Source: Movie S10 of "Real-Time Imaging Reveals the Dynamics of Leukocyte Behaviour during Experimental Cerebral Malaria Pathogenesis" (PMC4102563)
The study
The authors infect mice with the malaria parasite Plasmodium berghei ANKA, open a small window in the skull under anaesthesia, and use 2-photon microscopy to follow white blood cells in the surface vessels of the living brain.

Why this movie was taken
It is part of the description of how leukocytes behave in and around brain vessels during the disease. The mouse is a MacGreen reporter, 7 days after infection. GFP (green) marks myeloid cells: in the blood mainly monocytes and granulocytes, and also myeloid cells lying around the vessels. Vessels are not labelled in this movie. Single x-y plane, one panel. The printed clock runs from 0 to 24.9 s, about 0.1 s per distinct frame, but the methods state 1 frame per second, so the true interval is unsure. Printed scale bar 100 µm; the methods (300 µm field, 0.6 µm per pixel) would give a smaller field, so scale is also unsure.

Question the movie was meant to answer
How do the green cells move over time, and do any cross the vessel wall?

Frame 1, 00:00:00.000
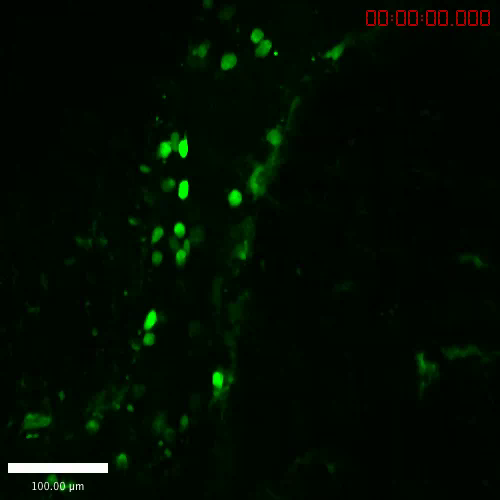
Myeloid cells appear to be gathered along a surface vessel of a malaria-infected brain, probably a venule. In MacGreen mice the Csf1r promoter drives GFP, so the reporter marks monocytes, some granulocytes and resident macrophages, but cannot by itself separate them. In venules generally, flowing leukocytes are slowed by selectins, then held by integrins binding ICAM-1 and VCAM-1 on the endothelium. Inflammation raises these ligands, and work on experimental cerebral malaria shows leukocytes accumulating in brain venules. The movie asks whether the cells flow, roll, crawl or stay arrested, and whether any leave the blood.

Compact, rounded or oval cells, the shape expected of blood leukocytes, lie in a loose column and scattered nearby. Opposite them, dimmer, elongated and branched cells form a slanting line that probably follows one vessel wall, as perivascular macrophages would. The dark band between is probably lumen, whose plasma and red cells carry no GFP. Branched cells far from it are likely meningeal macrophages or microglia. One round cell sits close to the wall-lining cells and another overlaps them, but without a vessel label their side of the endothelium is unknown. Stretched outlines could reflect shear, crawling or movement during the scan; a single frame cannot show which cells are adherent.

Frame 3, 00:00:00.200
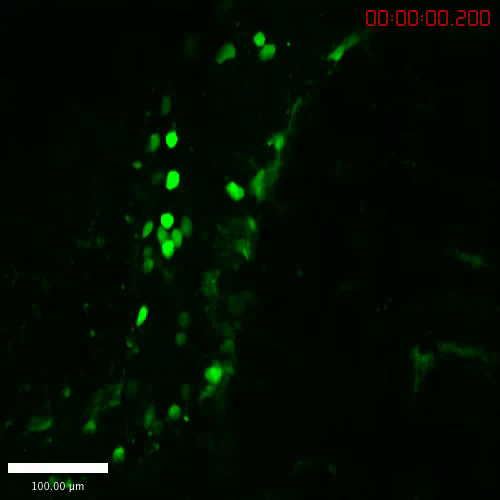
Most of the myeloid cells appear held in place, as integrin-mediated arrest on inflamed endothelium would do, though this interval is too short to prove it. The compact cells of the column keep their order and spacing while shifting together by about one cell diameter. Nearly all of that shift comes in the first step and then stops, so vessel and tissue movement from heartbeat or breathing explains it better than flow. The two brightest cells look less stretched now, so their earlier elongation was probably motion during the scan.

A few cells may be moving independently. A dim cell now lies ahead of the column's top pair, perhaps one that rolled from beside them, and the round cell near the wall-lining cells has shifted along them and become oval. The rounded cell at the lower end of the column is no longer visible, and dim ones have appeared in the lumen; these could be rolling or passing through focus. The wall-lining and distant branched cells persist, fitting resident macrophages. No cell is seen crossing the wall.

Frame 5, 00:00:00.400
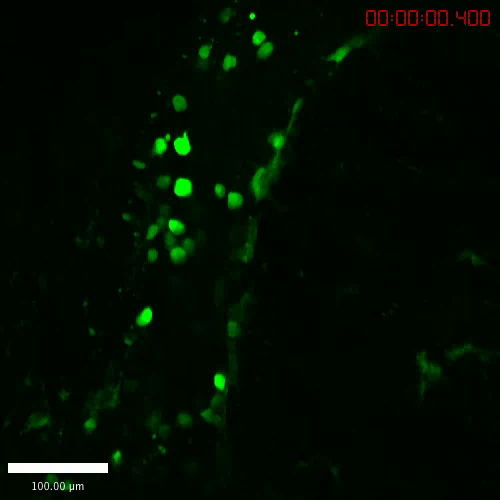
The compact myeloid cells still look mostly arrested, since they move as a group rather than streaming. The column and a dim cell below it shift together by about half to one cell diameter, in one step, then stop. The move is largely across the vessel, whereas rolling cells would travel along it. Neighbouring wall-lining cells barely move, so local deformation of the vessel, probably by pulse or breathing, explains this better than drift of the whole tissue.

The dim cell ahead of the column's top pair is an exception. It brightens with its neighbours, as expected if they moved into focus, yet it also gains about half a cell diameter on the pair, so it is probably creeping along the vessel by itself rather than held with the column.

The bright cell low along the wall now lies beside the lining rather than over it, with no sign of crossing. The oval cell higher up is round again, and a small cell has newly appeared beside it; this one, and dim lumen cells that vanished, could be flowing or changing focus. A short tail on one column cell may be a membrane tether, but overlap is possible.

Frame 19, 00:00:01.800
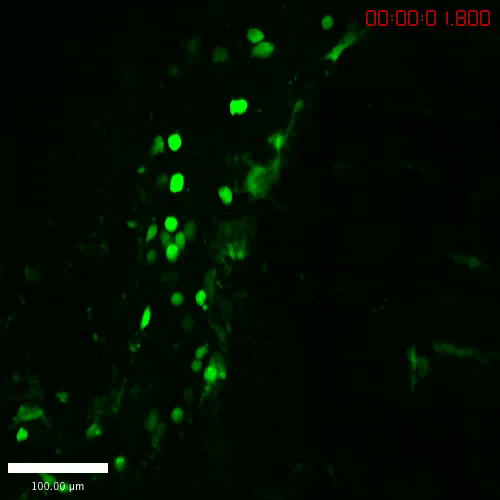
The myeloid cells now separate into two behaviours: a held population and a mobile one passing between it and the wall-lining cells. The brightest column cells, the cluster below them, the top pair and the round cell beside the lining all keep their places throughout, apart from small shifts of the vessel and tissue. This strengthens the case for integrin-mediated arrest.

Other bright, round cells run up the dark band, so it is perfused lumen carrying leukocytes. Early in the interval one passes the round cell beside the lining and reaches the far end of the vessel, covering about two to three and a half cell diameters per frame. At the end another follows much the same path at one to one and a half diameters per frame. It looks two-lobed in the last frame but was a single round cell just before, so motion during the scan probably split its outline.

The column cell's tail lasted several frames before fading, making chance overlap less likely; a tether or uropod is possible. The lining cell's branches come and go with focus, fitting a resident macrophage. No cell visibly crosses the wall.

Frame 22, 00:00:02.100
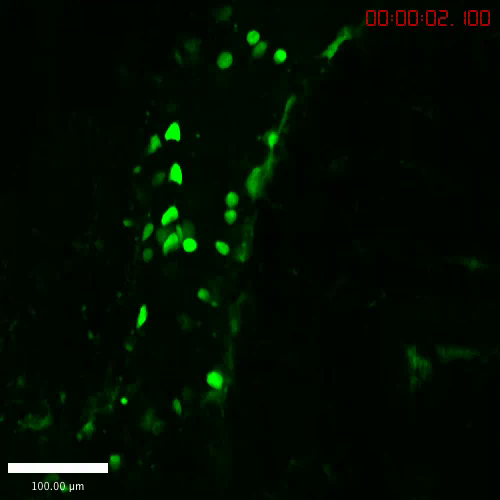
Leukocytes travel along the vessel between firmly held neighbours, which fits rolling on inflamed endothelium. The former two-lobed cell advances each frame toward the stationary pair at the far end of the vessel and ends just past it. It is compact throughout, so it is one cell. Others follow the same way along the wall-lining cells, and one stops just behind the stationary round cell there, at least for now.

Most steps are roughly one to two cell diameters. If frames are really one second apart, that fits selectin-mediated rolling; if 0.1 s, it is closer to fast, weakly tethered transport.

The column cells and the bright cell low along the wall stay put. The column cells become pointed or crescent-shaped together, after doubling for one frame, so vessel motion or a changed optical section is likelier than coordinated crawling. The lining cells keep their line, and no cell visibly crosses the wall.

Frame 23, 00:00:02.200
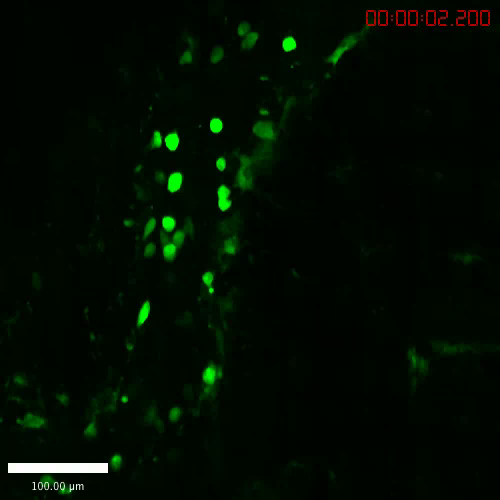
Leukocytes keep moving along the lumen while the arrested cells stay put, which fits rolling past firmly held neighbours. The clearest case is a cell low in the channel with a small trailing spot: it advances one to two diameters toward the top of the column, while the nearby lining shifts the other way, across the vessel. The spot could be a membrane fragment or tether. A bright cell near the far end also moves ahead as its neighbours shift back together.

Two more round cells now lie in mid-channel, and the bright cell beside the lower cluster is gone. They were probably carried along, but matching them is uncertain. The two touching cells near the lining may be the earlier pair, shifted with the wall.

The column's crescent cells are round again in one step, too uniformly for crawling, supporting vessel motion as the cause. The round cell on the lining shifts and blurs with it, so it may be attached there or be part of a macrophage. No crossing is visible.

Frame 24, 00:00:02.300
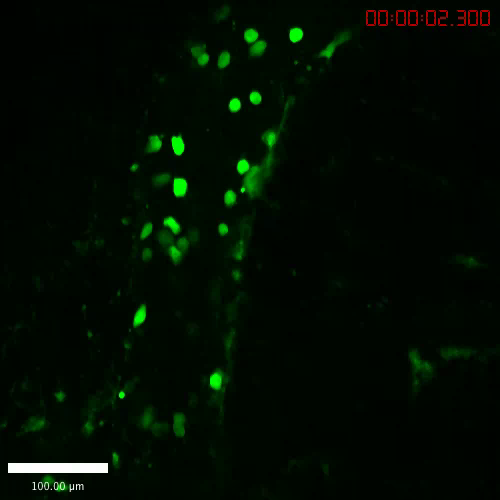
Leukocytes keep passing up the lumen between the lining and the arrested column, and their spacing along the channel changes, as expected of cells moving at individual speeds. The two touching cells have separated: one is the round cell that has sat beside the lining from the start and stays there, while its companion is gone from behind it, having probably moved on ahead. A round cell now sits where the channel was empty below them, most likely the low cell advanced by several diameters. Two lie side by side farther ahead, though individual matches are uncertain.

The column and lower cell beside the lining shift with the distant branched cells, consistent with continued arrest. Dimmer cells flanking the column shift the opposite way, perhaps through vessel pulsation or a change in depth. The round body on the lining now tapers into its thin process, making part of a perivascular macrophage likelier than an attached leukocyte. No cell is seen crossing the wall.

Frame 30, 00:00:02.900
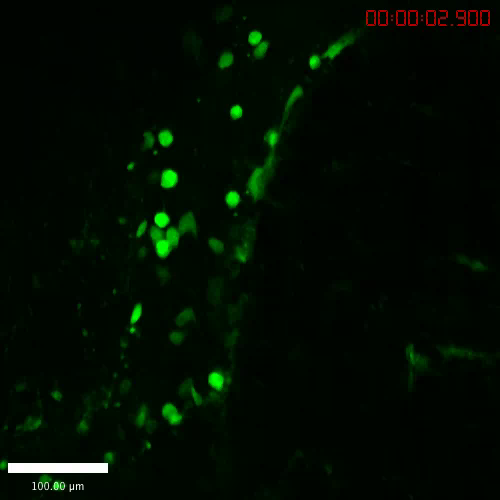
Leukocytes travel at different speeds in the same channel, as expected when each differs in how strongly it grips the endothelium or how near the wall it travels. Two compact cells follow the lining past its round swelling and move onward in steps of about one to two diameters. Later, another cell appears to enter from low in the channel and cover several diameters per frame, nearer mid-lumen. Slow wall-hugging cells are probably rolling, while the faster one may be flowing or weakly tethered, though its frame-to-frame match is less secure.

The round cell beside the lining is held: it keeps its place while others go by. The column, top pair and low cell by the lining also remain, strengthening the case for firm arrest on both sides of the channel. The swelling still joins its process, fitting a macrophage. One traveller now lies in a gap in the lining's line, but nothing shows it crossing the wall.

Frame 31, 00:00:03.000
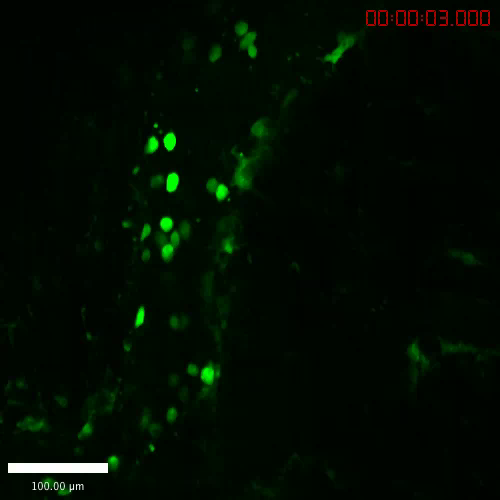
The vessel's two banks move toward each other while leukocytes arrested on each side keep their positions, as expected of cells held to separate stretches of wall. The lining, the held cell beside it and the low bright cell shift about a cell diameter into the channel, while the column and the dim cells behind it shift slightly the other way. The distant branched cells hardly follow the lining, so this is a change in the vessel rather than drift of the whole tissue, and the column is probably anchored away from the lining's wall. Pulse or breathing could narrow the vessel, but a new depth across a round vessel would also look narrower, and the lining has blurred.

Traffic continues. A dim cell now sits against the held cell, and a third joins the stationary pair at the far end; each could be a lower cell carried several diameters onward, though the matches are uncertain. The traveller in the lining's gap is gone; it probably moved on or left focus, and no crossing is visible.

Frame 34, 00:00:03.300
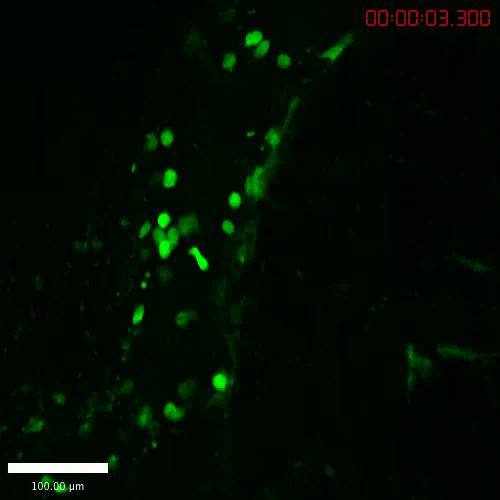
Leukocytes run past arrested neighbours along the lining without being captured. The dim cell beside the held cell was only passing: it can be followed past the lining's swelling and beyond. A second cell starts beside the low bright cell and takes nearly the same route, now lying just behind the held cell. Both usually cover about three to four diameters per frame. Weak, transient adhesion is plausible, but at 0.1 s per frame their speed would point to near-free transport.

The tissue first shifts together, then the column and lining separate, reversing the earlier narrowing. The held cell and low bright cell follow the lining, supporting attachment on that side. Pulsation could widen the lumen, but the upper column dims as the lining sharpens, so a depth change probably contributes.

A bright dumbbell-shaped cell appears mid-lumen in one frame. It could be deformed, paired or distorted by motion during the scan. No crossing is visible.

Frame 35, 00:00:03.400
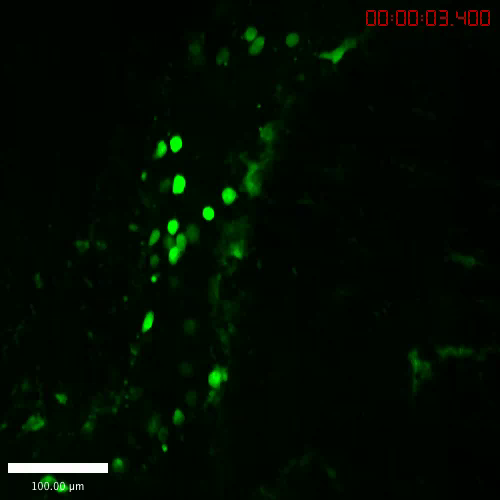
The vessel narrows again, reversing the latest widening, while arrested leukocytes stay with their own bank. The column, with its small bright companions, moves nearly a cell diameter into the channel; the lining, held cell and low bright cell shift about half as far the opposite way. This repeated back-and-forth fits pulse or breathing. The column brightens as the lining blurs, so a depth change again probably contributes.

Traffic continues between them. The dumbbell-shaped cell is gone, and a bright round cell lies about four diameters onward in mid-lumen. If it is the same cell, the dumbbell was a passing deformation or distortion during the scan. It could instead be the dimmer second traveller, which has left its place behind the held cell, now shifted off the wall. Near the far end, one leukocyte advances about two diameters while three neighbours shift back with the lining, so they are probably held and it is not. No crossing is visible.

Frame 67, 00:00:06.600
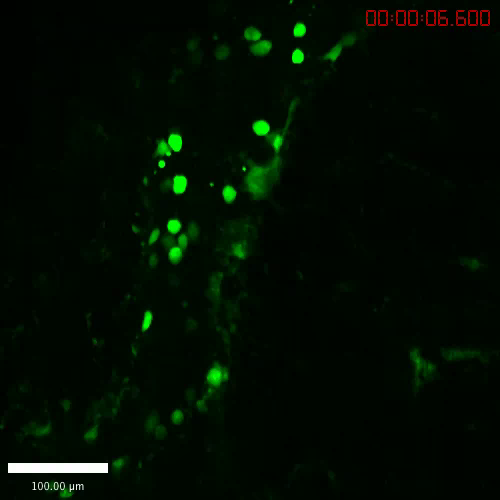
Leukocyte traffic through the vessel comes in uneven bursts while the arrested population barely changes. The bright mid-lumen cell runs on to the far end within a few frames, and the channel beside the column then stays nearly free of bright travellers. Dim cells appear low in the channel, and a string of brighter ones follows along the lining, bunching for a moment around the held cell. By the end the bunch has dispersed onward, one cell is moving beside the lining's upper swelling and two are near the far end. Uneven delivery from upstream could explain this, though cells outside the focal plane would be missed.

The column, top pair, held cell and low bright cell keep their places throughout, even as the bunch passes, supporting firm integrin-type adhesion. On the column's bank, two sub-cell-sized GFP bodies creep from the lower cluster at about half a cell diameter per frame, then stall just behind the top pair. They may be membrane fragments gripping the wall, which would explain both the slow travel and the stop. The lining's swellings join a long, thin process, strengthening the macrophage reading. The cell beside it shows no sign of crossing.

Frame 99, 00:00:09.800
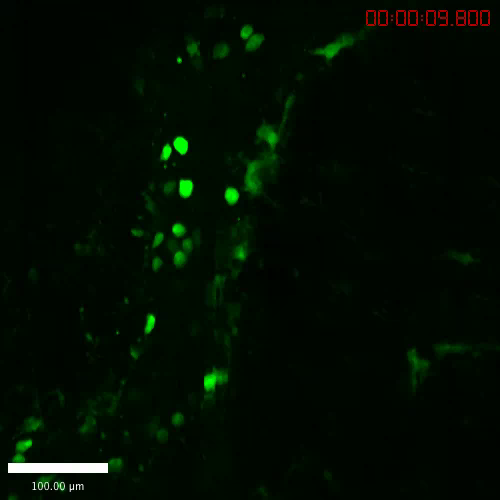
Firm arrest persists while bright leukocyte traffic through the channel thins to occasional passers-by. The cell beside the lining's upper swelling was only passing: it follows the swelling's process on to the far end at one to one and a half diameters per frame. Midway, two more leukocytes come up one behind the other, pass the held cell and leave by the far end, each covering several diameters per frame at times. The channel is then almost empty.

The column, top pair, held cell and low bright cell keep their places apart from small shared shifts. A study of pial vessels in this disease model counted cells as adherent after 30 seconds without movement (PMC3118350); the column would meet that at one frame per second, but not by the printed clock.

Sub-cell-sized GFP bodies move at very different speeds. Ahead of the top pair, one reaches the far end at about half a diameter per frame, while another creeps far more slowly. A third lingers on the upper swelling, then edges along its process. They may be myeloid microvesicles or fragments gripping the wall with different strength. Two bright cells newly appear beyond the channel's low end, perhaps fresh arrivals. No crossing is visible.

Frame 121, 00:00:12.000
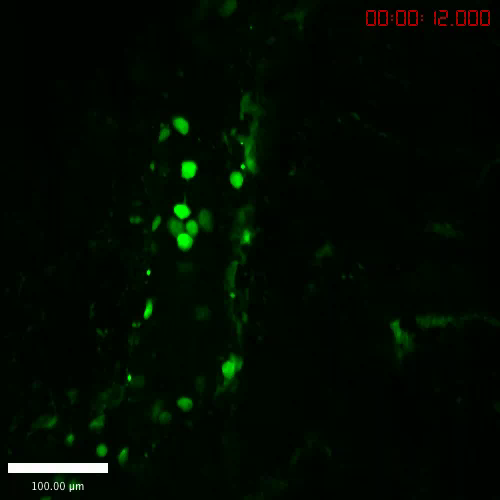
A fresh burst of leukocytes passes the arrested cells, and then the whole field jumps without dislodging them. Midway, cells come up beside the lining; at least one reaches the held cell, slips past it and goes on along the upper swelling to the far end, so contact with the held cell did not capture it. On the column's bank, another leukocyte catches up with the elongated cell, touches it and passes beyond it before disappearing from focus.

In the last two frames the vessel and surrounding tissue are displaced by one to two cell diameters and reshaped. The column, top pair, held cell and low bright cell all move away from the channel's low end, the lining swings upright toward the channel, and the far-end leukocytes leave view. The frame in between is sheared, so abrupt animal or tissue movement with a depth change explains this better than pulse, migration or crossing.

A thin process repeatedly shows on one column cell, pointing the way travellers go. A load-bearing tether would trail upstream, so a uropod or flow-drawn membrane such as a sling fits better (rolling neutrophils, PMC4928115). Small GFP bodies gather ahead of the top pair, perhaps loosely attached fragments. No cell is seen crossing the wall.

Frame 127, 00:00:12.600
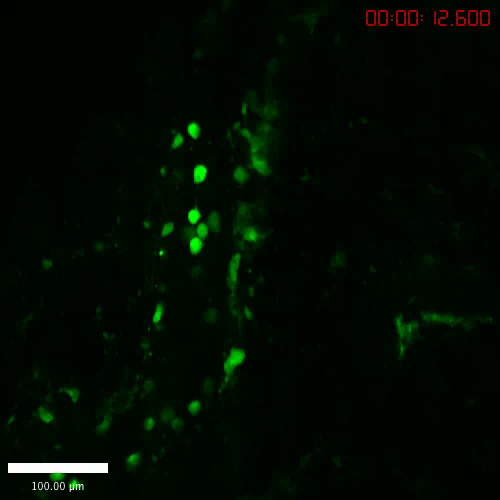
Small GFP-bearing bodies move along the column's bank at very different speeds, as expected if they grip the endothelium with different strength. One, clearly smaller than the column cells, passes the column's top pair. It covers about two cell diameters per frame at first, then one or less, and is gone from view at the end. A brighter speck creeps from the low bank toward the elongated cell there, also slowing, and another beyond that cell advances only about one and a half diameters in all. All progress in the direction of leukocyte travel. They may be membrane fragments, or leukocytes only partly in the focal plane; stronger adhesion or slower local flow could brake them.

At the low end, a round leukocyte probably rolls up to the dim pair in steps of about half a diameter, passing one that keeps its place.

The vessel stays in the position it took in the sudden jump just before, rather than swinging back, which separates that displacement from the earlier pulsing. The column, still bearing its thin process, and the held cell remain arrested. The held cell dims, probably from a depth change; no crossing is visible.

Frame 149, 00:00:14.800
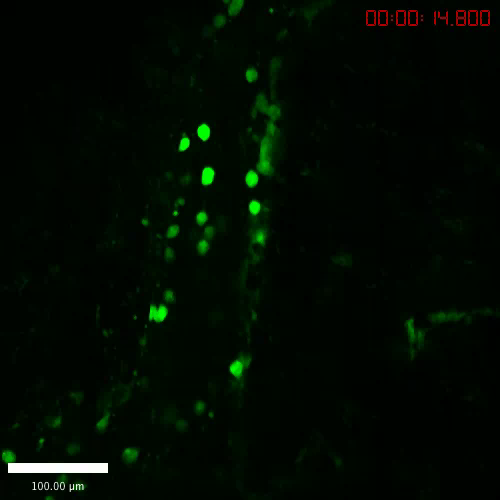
A new burst of leukocyte traffic follows the lining while the main arrested cells hold, so adhesion and transport still run side by side. One bright round cell gives the clearest case of slow rolling so far: it comes up to the low bright cell, passes it, and continues along the lining for many frames at mostly less than one cell diameter per frame. It then speeds up to one or two diameters and now lies just behind the held cell. Over the same stretch another cell goes past the held cell in larger, growing steps and is now beyond the lining's upper swelling. Different grip on the endothelium, or different distance from the wall, would explain the contrast.

The held cell flickers between dim and bright without leaving its place, supporting depth changes as the cause of its dimming. The column and top pair move only with the tissue.

The low bright cell is probably a dimmer, tapered macrophage-like body with a round leukocyte beside or over it. The round cell brightens there midway, just after the slow roller has moved on separately, so it more likely came back into focus than was newly captured.

On the column's bank, a second bright body now touches the elongated cell, too briefly to call capture. No crossing is visible.

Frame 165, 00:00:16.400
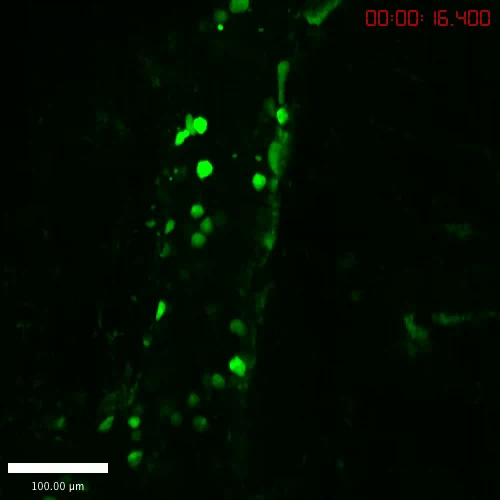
The vessel keeps arrested leukocytes in place while GFP-bearing bodies slip past on both banks. On the column's bank, one sub-cell-sized body can be followed past the uppermost column cell, around the larger member of the top pair and on toward the far end, at roughly one cell diameter per frame. It is probably a membrane fragment or the edge of a partly focused leukocyte; either way, contact with an adherent cell did not hold it. A second small body reaches the other member and seems to stay, and a dim, elongated cell now lies between the pair, too briefly to call capture.

Near the lining, the slow roller behind the held cell touches it, slips by on the lining side and goes on to the far end at one to two diameters per frame, faster than it came. Contact therefore failed to stop a cell that was already rolling slowly. More round cells queue toward the low bright cell, whose round neighbour persists, favouring adhesion. The second body at the elongated cell left immediately, so it was not captured.

Finally the held cell and the sharpened lining move away from the column, widening the channel, again probably pulsation plus a depth change. No crossing is visible.

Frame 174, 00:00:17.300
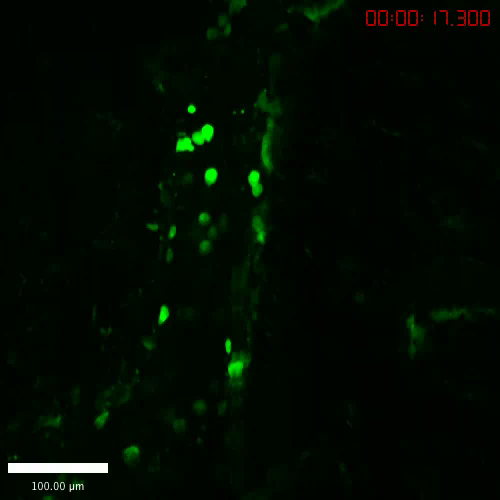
Leukocytes and smaller GFP-bearing bodies now catch up with arrested cells and slow on reaching them. One round cell, first seen beside the lower column cluster, probably travels about three diameters per frame, passes the uppermost column cell, then brakes against the larger member of the top pair and shifts round its edge. Weak adhesion between leukocytes, known in other vessels through PSGL-1 and L-selectin, could do this, but local endothelial adhesion or sheltered flow could too.

A small body follows the same bank at about one diameter per frame and ends against the pair's smaller member. The earlier body there, which I thought stayed, probably detached and now creeps ahead; the dim cell between the pair also seems to have moved on toward the far end. Such contacts can therefore be brief.

Two travellers come up along the lining; the leader slows and now touches the held cell, too recently to call capture. The main arrested cells move only with the narrowing vessel, and no crossing is visible.

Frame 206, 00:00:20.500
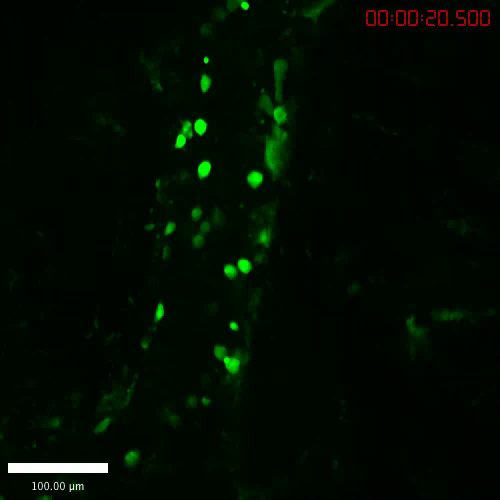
A rolling leukocyte is seen coming to arrest. The cell that had braked against the larger member of the top pair slips past it, moves on about two diameters, slows over the next few frames and stops ahead of the pair, where it stays to the end, shifting only with the tissue. Slow rolling ending in arrest is what integrin engagement would produce, and the contact just before makes secondary capture, in which a bound leukocyte tethers a passing one, a fair possibility.

The same route does not always end in capture. A later leukocyte brakes at the same member, slips by, touches the newly stopped cell and moves on. Near the end another creeps up the bank at about half a diameter per frame, presses against the pair's smaller member and begins to slide past it.

Along the lining, the follower touching the held cell leaves, and a bright roller then comes up at about one diameter per frame, squeezes by on the lining side and is lost at the lining's swelling. Others fade at the same spot while still moving, so leaving the focal plane is likelier than crossing. Two leukocytes now roll side by side in mid-channel.

A round body on the upper lining persists but brightens and dims with its club-shaped process, so a macrophage body entering focus is at least as likely as an attached leukocyte. No crossing is visible.

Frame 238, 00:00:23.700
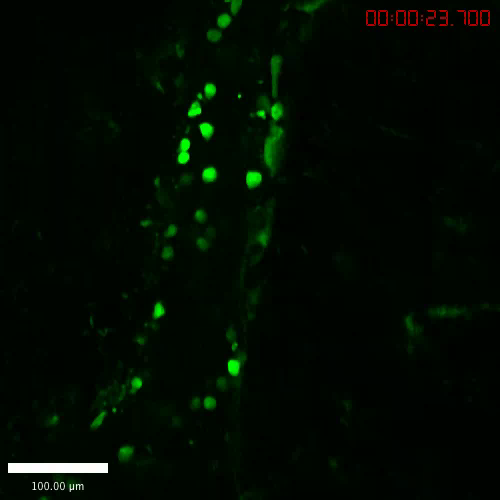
A second rolling leukocyte comes to arrest on the column's bank. The cell pressed against the top pair's smaller member slides past it, covers about two to three diameters in two frames and stops ahead of the pair, beside the first newly arrested cell; both are still there at the end. Each therefore touched a bound leukocyte, slipped by and stopped within a few diameters downstream. Secondary capture, thought to matter more in larger venules (PMC5437312), would do this, but locally dense adhesion ligands or sheltered flow could too. The second cell dims for a while and recovers in place, as a depth change would cause. Late on, a third leukocyte moves about three diameters up this bank and now touches the smaller member.

The two cells rolling side by side reach the held cell together at one to one and a half diameters per frame. One passes on the channel side and goes on to the far end; the other squeezes between it and the lining and is soon lost there. Later visitors to the held cell also pass or vanish while it stays.

The round cell at the low bright body persists, favouring firm adhesion. The round body on the upper lining shifts only with the lining, and no crossing is visible.

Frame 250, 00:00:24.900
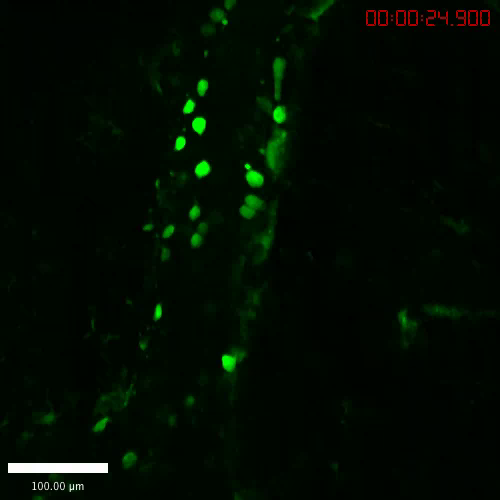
Leukocyte capture stays selective to the end of the movie: the two newer cells ahead of the column's top pair keep their places, while other contacts dissolve. The third cell, touching the pair's smaller member, was not captured; a dim cell shows between the pair, then against each newer cell in turn, as if it slipped past them all, and is gone. The cluster therefore grew by two cells at most. An adhesive patch of endothelium and tethering by bound leukocytes both remain possible, and neither holds every cell that takes this route.

A further burst of traffic reaches the lining. One bright cell passes the low bright body without stopping and soon leaves view, probably moving fast. Others roll up mid-channel at about one diameter per frame, and two touching leukocytes now lie just behind the held cell. They had been moving at much the same pace all along and show no slowing, and the movie ends too soon to call them captured.

The column, held cell and low bright cell shift only with the tissue, fitting firm adhesion. Across the movie, myeloid cells arrest, roll or flow past; none visibly crosses the wall, although this short, single-plane, vessel-unlabelled record cannot exclude slower exit.

